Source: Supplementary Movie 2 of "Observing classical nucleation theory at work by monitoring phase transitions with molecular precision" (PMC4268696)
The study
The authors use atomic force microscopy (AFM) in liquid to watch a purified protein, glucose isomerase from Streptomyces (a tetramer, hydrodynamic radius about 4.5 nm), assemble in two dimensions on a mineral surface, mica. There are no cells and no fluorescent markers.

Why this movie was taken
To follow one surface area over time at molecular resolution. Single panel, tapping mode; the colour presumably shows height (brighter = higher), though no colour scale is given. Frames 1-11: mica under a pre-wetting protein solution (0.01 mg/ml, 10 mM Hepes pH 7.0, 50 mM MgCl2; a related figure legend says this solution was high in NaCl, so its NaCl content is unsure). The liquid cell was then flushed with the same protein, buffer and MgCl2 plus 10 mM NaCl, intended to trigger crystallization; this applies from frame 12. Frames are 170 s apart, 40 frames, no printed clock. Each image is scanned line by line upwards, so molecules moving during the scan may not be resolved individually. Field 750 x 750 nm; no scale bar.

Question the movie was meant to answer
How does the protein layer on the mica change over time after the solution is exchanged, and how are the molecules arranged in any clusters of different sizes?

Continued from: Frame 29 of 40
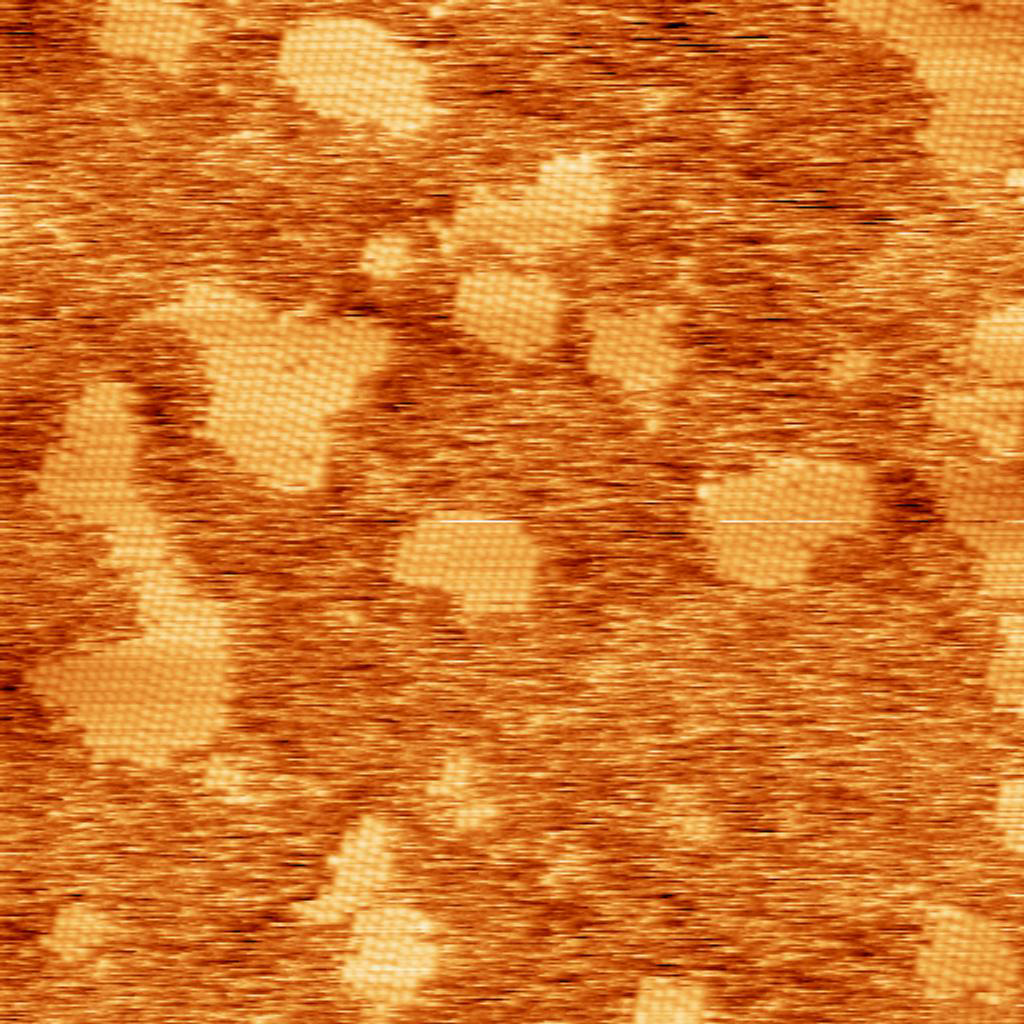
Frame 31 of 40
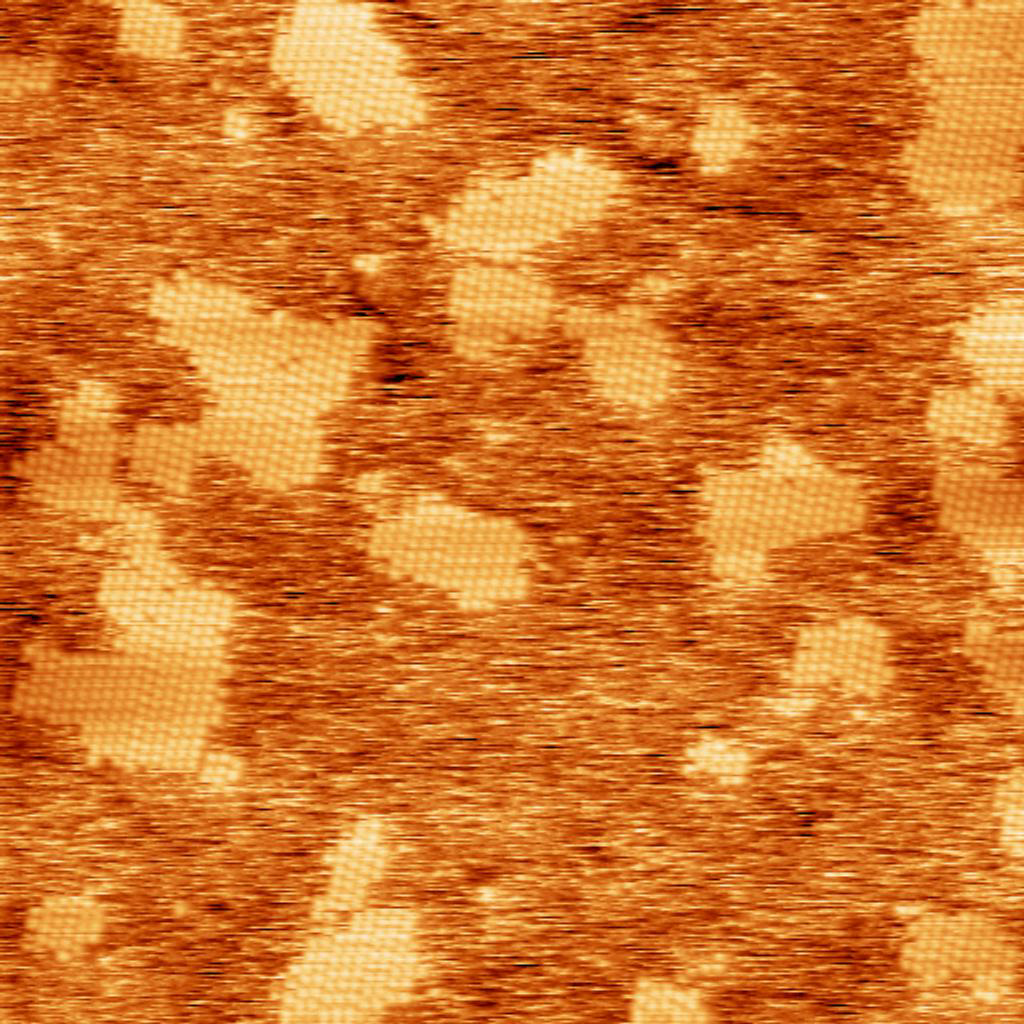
The crystals keep exchanging tetramers rapidly at their edges, where whole arms come and go within single 170 s intervals. The largest single gain is at the lower edge: the crystal there expands from about 50-60 to about 100 tetramers in frame 30, leaving a gap that opens downward, then loses part of this by frame 31. The upper crystal of the central-upper pair loses its left arm in frame 30 and regains a fuller one by frame 31, while the lattice beside the pair develops a narrow slit, then closes it. Packing stays regular once filled, so arriving tetramers probably settle into lattice positions. By contrast, a vacancy-like dark spot inside the left-centre crystal stays at nearly the same site, perhaps because enclosed sites are harder to reach.

The far-left bridge proves reversible: it breaks in frame 30 and a thin link returns in frame 31, while a new ordered block forms between the far-left and left-centre crystals. Its rows sit about 2 nm out of step with both neighbours, so it has joined neither lattice.

Turnover of small islands continues: two below the central crystal exist only in frame 30, while a lattice of roughly 40 tetramers appears below the right-centre crystal in frame 31.

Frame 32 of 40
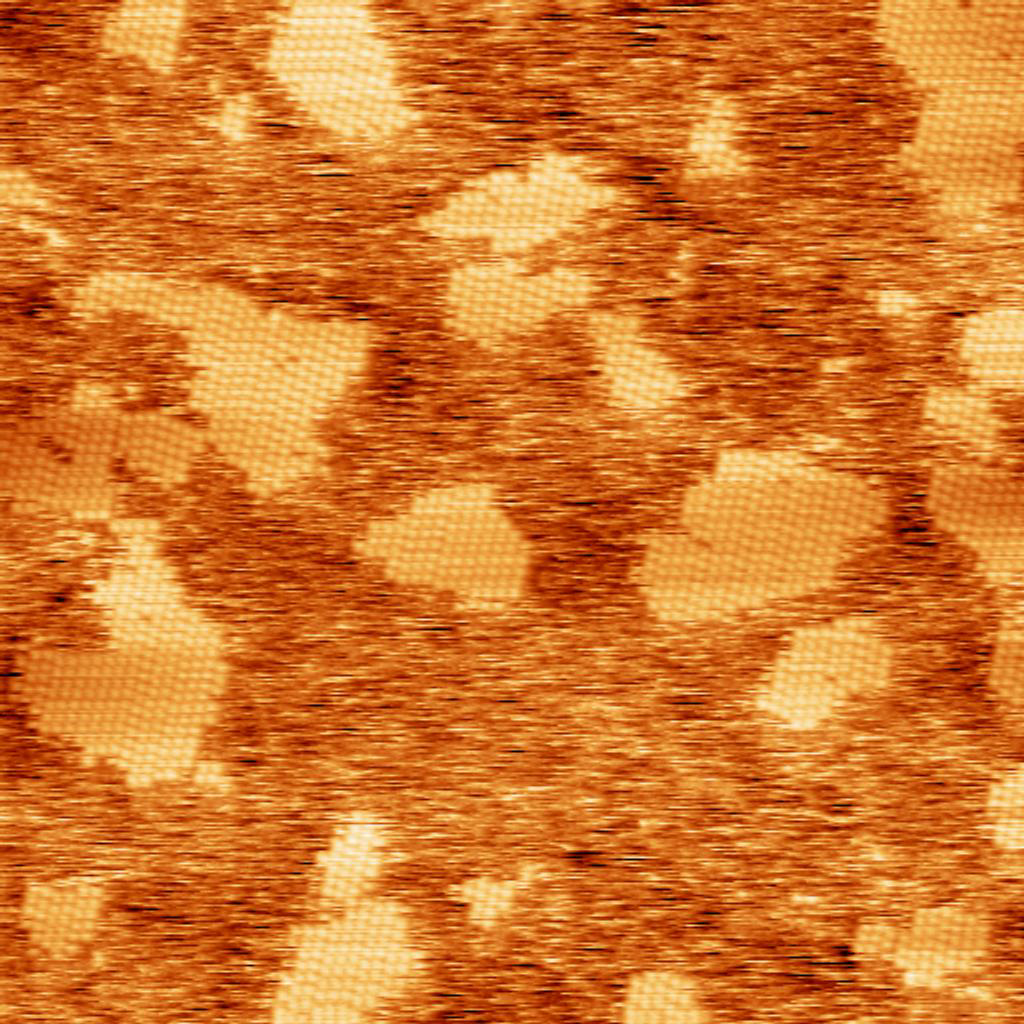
The right-centre crystal grows in a burst, roughly doubling to well over 150 tetramers within one scan interval. The net gain, around one tetramer every two seconds, resembles the fast growth of frame 21. Tetramers fill the re-entrant corner beside its lower arm, where they probably gain more neighbours than on a straight edge, and also extend the lower-left side. Rows look continuous across most of the crystal, but a short slit remains in the new part. It could be a few unfilled sites or a trace of a small raft joining.

Nearby crystals do not follow suit. The lattice beside the central-upper pair shrinks to about half, while the pair's lower member grows toward it. Dissolution there could supply only part of the burst, so the mobile pool probably feeds the rest.

The left-centre crystal extends a long upper-left arm yet keeps its vacancy-like spot. The far-left lattice meets last scan's new block, with gaps along the join.

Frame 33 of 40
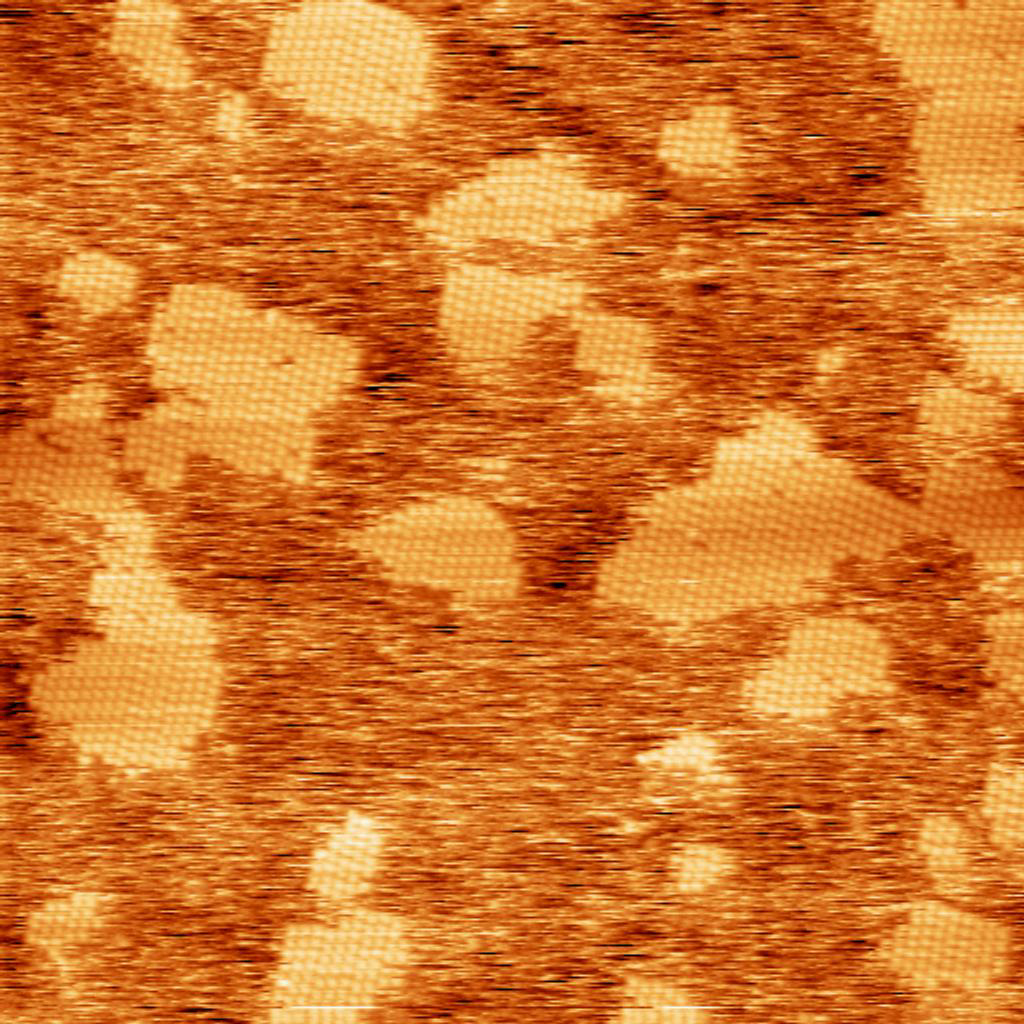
The right-centre crystal keeps advancing after its burst, adding roughly 50-70 tetramers net. Growth is directional: the re-entrant upper-left flank fills and a stepped peak rises above it, while the lower edge changes little. Most of last scan's slit closes into regular rows, leaving a vacancy-like spot, consistent with tetramers filling lattice sites. A narrow arm now reaches the right-edge crystal; shared lattice across that contact is not established.

The left-centre crystal instead remodels. Its long upper-left arm breaks, leaving an ordered island near the former tip, so a small crystal can arise by loss of a connecting section as well as by nucleation. Meanwhile its left shoulder fills and joins the neighbouring block, which still has a gap toward the far-left lattice. Thin arms probably break easily because so many tetramers sit at edges, whereas concave corners offer more contacts.

Small new islands appear near the lower right as another near the lower edge vanishes, so nucleation and dissolution continue together.

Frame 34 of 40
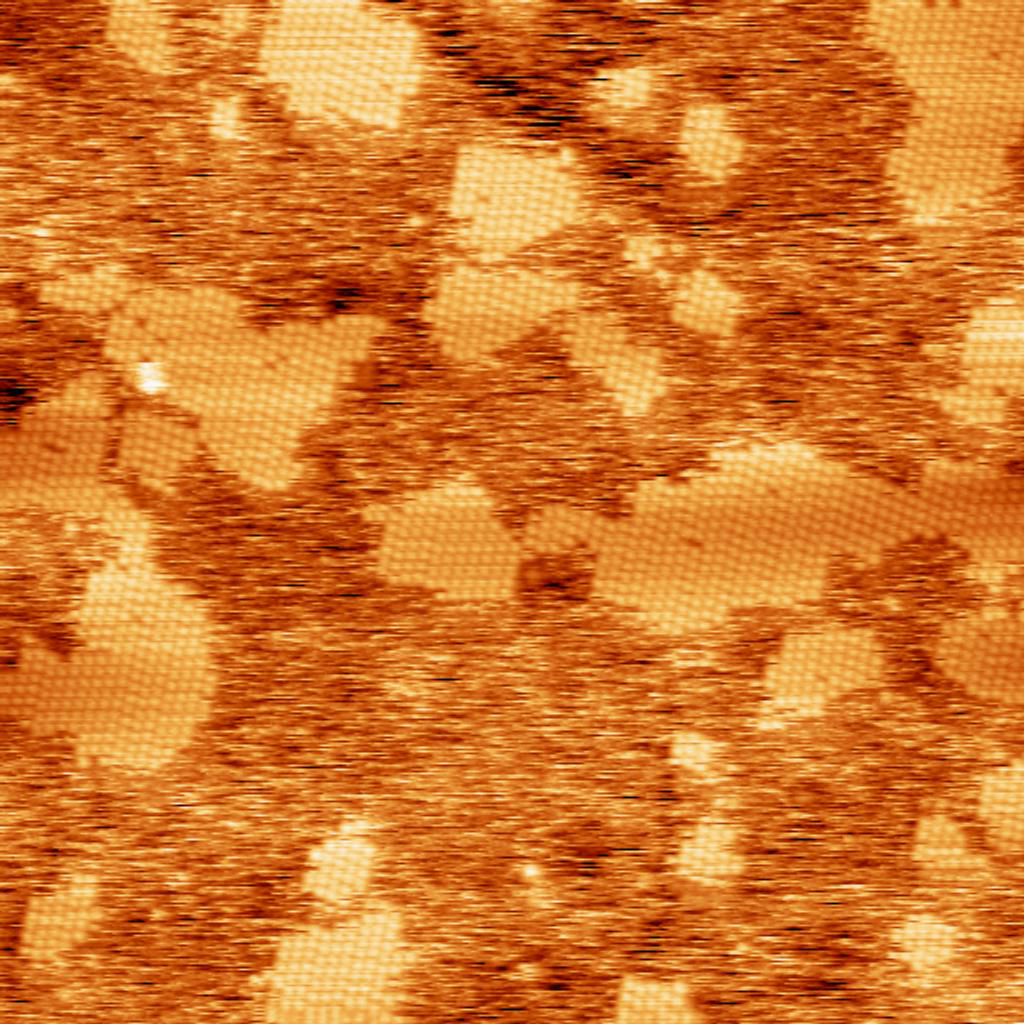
The crystals rework their outlines, losing exposed projections while filling straighter edges. The upper member of the central-upper pair gives up both side arms but gains an upper-left corner and lower rows, becoming a compact block; its seam with the lower member persists. The right-centre crystal likewise loses its stepped peak as it broadens beneath and thickens its contact with the right-edge crystal. Poorly supported tetramers probably leave first, and replacements settle where they gain more neighbours.

An ordered block of roughly 20-25 tetramers now extends from the right-centre crystal to the central one, with a narrow gap on the central side. At the thickened right-edge contact the rows still step sideways by about 1 nm, so contact again does not mean a shared lattice.

The left-centre crystal reaches the island left by its broken arm but separates from the neighbouring block, so joining is reversible. New islands form to the right of the central-upper pair while the lower-right island shrinks to about a third: growth and dissolution still coexist, depending on local contacts and supply.

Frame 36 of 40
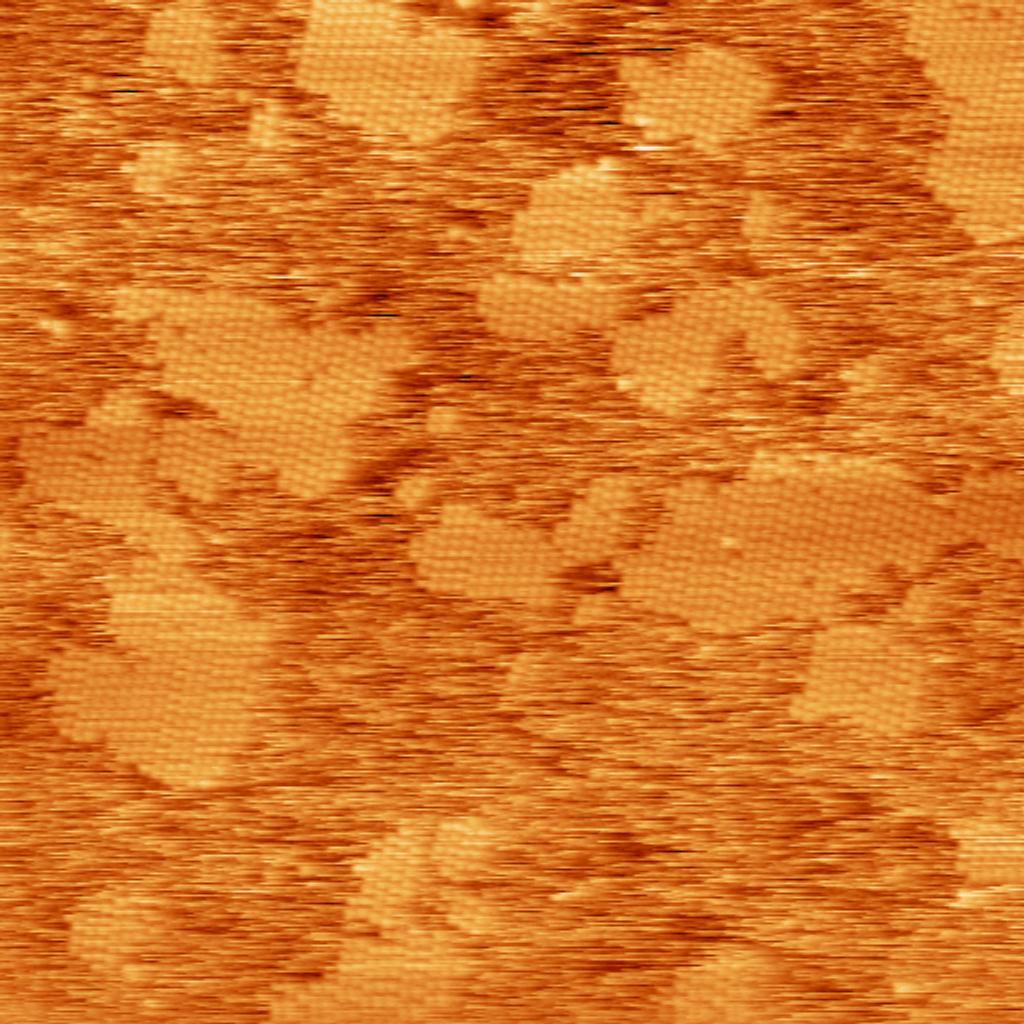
The crystals link and separate again while whole islands turn over within single intervals. Near the top, two small islands shrink by frame 35, then a lattice of roughly 55-70 tetramers occupies the area between them in frame 36. Those remnants hold too few molecules, so the mobile pool probably supplies most of it, though a drifting raft remains possible. Meanwhile an ordered island right of the central-upper pair exists only clearly in frame 35, and several lower-right islands vanish, although weaker contrast in frame 36 could hide faint ones.

The lattice beside the pair broadens, then an arch joins it to its right-hand neighbour, leaving a notch. The pair's lower member loses its lower part. The block between the central and right-centre crystals spans both in frame 35, but is reshaped and gapped from the right-centre crystal in frame 36. Inside the right-centre crystal, a bright spot now sits about one lattice position from a persistent vacancy, which itself stays dark. It is perhaps a tetramer caught on top of the lattice or a neighbour not fully seated, so the empty site has not been filled.

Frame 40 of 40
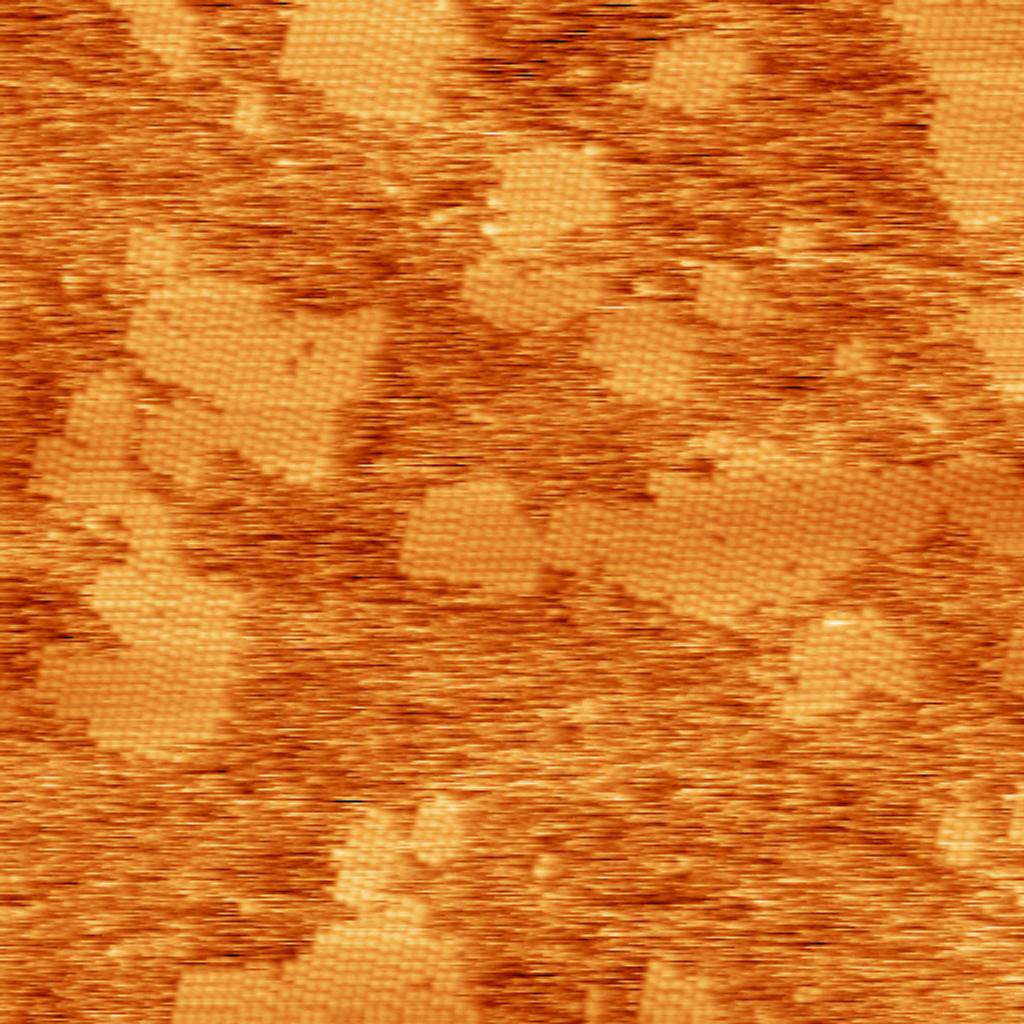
The crystals remain in active exchange to the end, eroding and refilling rather than settling into a final shape, yet the lattice as a whole has stopped spreading: it covers about 22-24% of the area in every scan of these last 11 minutes. The upper member of the central-upper pair narrows by roughly a third to a half in frames 37-38, then recovers from frame 39 as a compact, regularly packed block. It keeps the same sideways offset from its lower partner, so refilling does not bring the two lattices into step. The right-centre crystal likewise loses its left flank, then refills it in frames 39-40 and takes in the shrunken block beside it. The bright spot inside it lasts into frame 37 and is gone by frame 38, while the vacancy next to it stays dark throughout, so that molecule probably left rather than filling the gap.

The arch beside the pair survives until frame 39, then breaks, leaving a small ordered island. Other islands near the lower left and lower right dwindle and vanish.

Resolved clusters, from a few molecules to well over 100, share row-like packing, so ordered assembly from small sizes is the simplest reading. Attachment and release nearly balance over this field, though disordered stages faster than the scan remain possible.

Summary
Glucose isomerase tetramers adsorb on mica and lock into one-layer crystals when attachment is strong enough but still reversible. In the pre-wetting solution (frames 1-11, 0-28 min) no lattice forms; streaks and brief raised patches fit weakly held, mobile protein. After the exchange, separate ordered islands appear in frame 12 (about 31 min by frame count). Less Na⁺ competing with Mg²⁺ for mica is the probable trigger, though the initial NaCl content is uncertain. The paper's companion movie fits this: with 50 mM MgCl2 and no NaCl listed, crystals cover most of the mica, but it is a separate preparation. Crystals then enlarge unevenly: some double within 170 s, while neighbours shrink or vanish. A burst of small islands late in frames 22-26 (60-71 min) mostly dissolves by frame 29 (79 min). The right-centre crystal grows rapidly in frames 32-33 (88-91 min) and later loses and refills its flank. Lattice covers about 6% of the area in frame 14 and about 24% by frame 34 (94 min), then stays at 22-25% to frame 40 (110 min). Edges still exchange molecules, probably with a mobile pool, so the plateau is a balance rather than a halt.

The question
The movie answers the question partly. It clearly shows the layer changing from unresolved, mobile material (frames 1-11) to many crystals that nucleate, grow, dissolve and touch (frames 12-40). Clusters from a few molecules wide (frame 14) to well over 150 tetramers (frames 33 and 40) share regular rows about 8-9 nm apart, and new parts are ordered when first resolved. The larger separate crystals run their rows in nearly the same direction, within about 5°, from frame 14 to the end. Ordered assembly from the smallest resolvable size is therefore the simplest reading, with the mica probably setting the direction. The movie cannot exclude disordered precursors shorter than 170 s or too mobile to resolve. Raft arrival also remains possible.

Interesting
First, neighbouring crystals can touch without fusing. The central-upper pair shares one orientation, but its rows stay shifted sideways by roughly a quarter to a third of a spacing (2-3 nm) from frame 22 to 40, despite refilling on both sides. The block beside the left-centre crystal is offset by about 2 nm too. Each crystal thus keeps the position it nucleated in, and the misfit probably blocks healing. The offset is clear; that mica pins it is a guess, which imaging the mica lattice beneath would test.

Second, vacancy-like spots outlast mobile edges. One in the left-centre crystal recurs at nearly the same site from frame 28 to 40, and one in the right-centre crystal stays dark from frame 32 to 40. Access may be blocked, or a damaged molecule may sit low. I am fairly confident of persistence, less so that molecules never exchange there between scans; faster imaging of single sites and varied protein concentration would help.

Third, growth comes in local bursts: the right-centre crystal doubles in frame 32, by about one tetramer every two seconds, while the lattice beside the central-upper pair shrinks to half. Re-entrant corners, local supply or raft capture could explain this; the burst is clear. High-speed AFM, repeated at different tapping forces, could separate these mechanisms from tip effects.

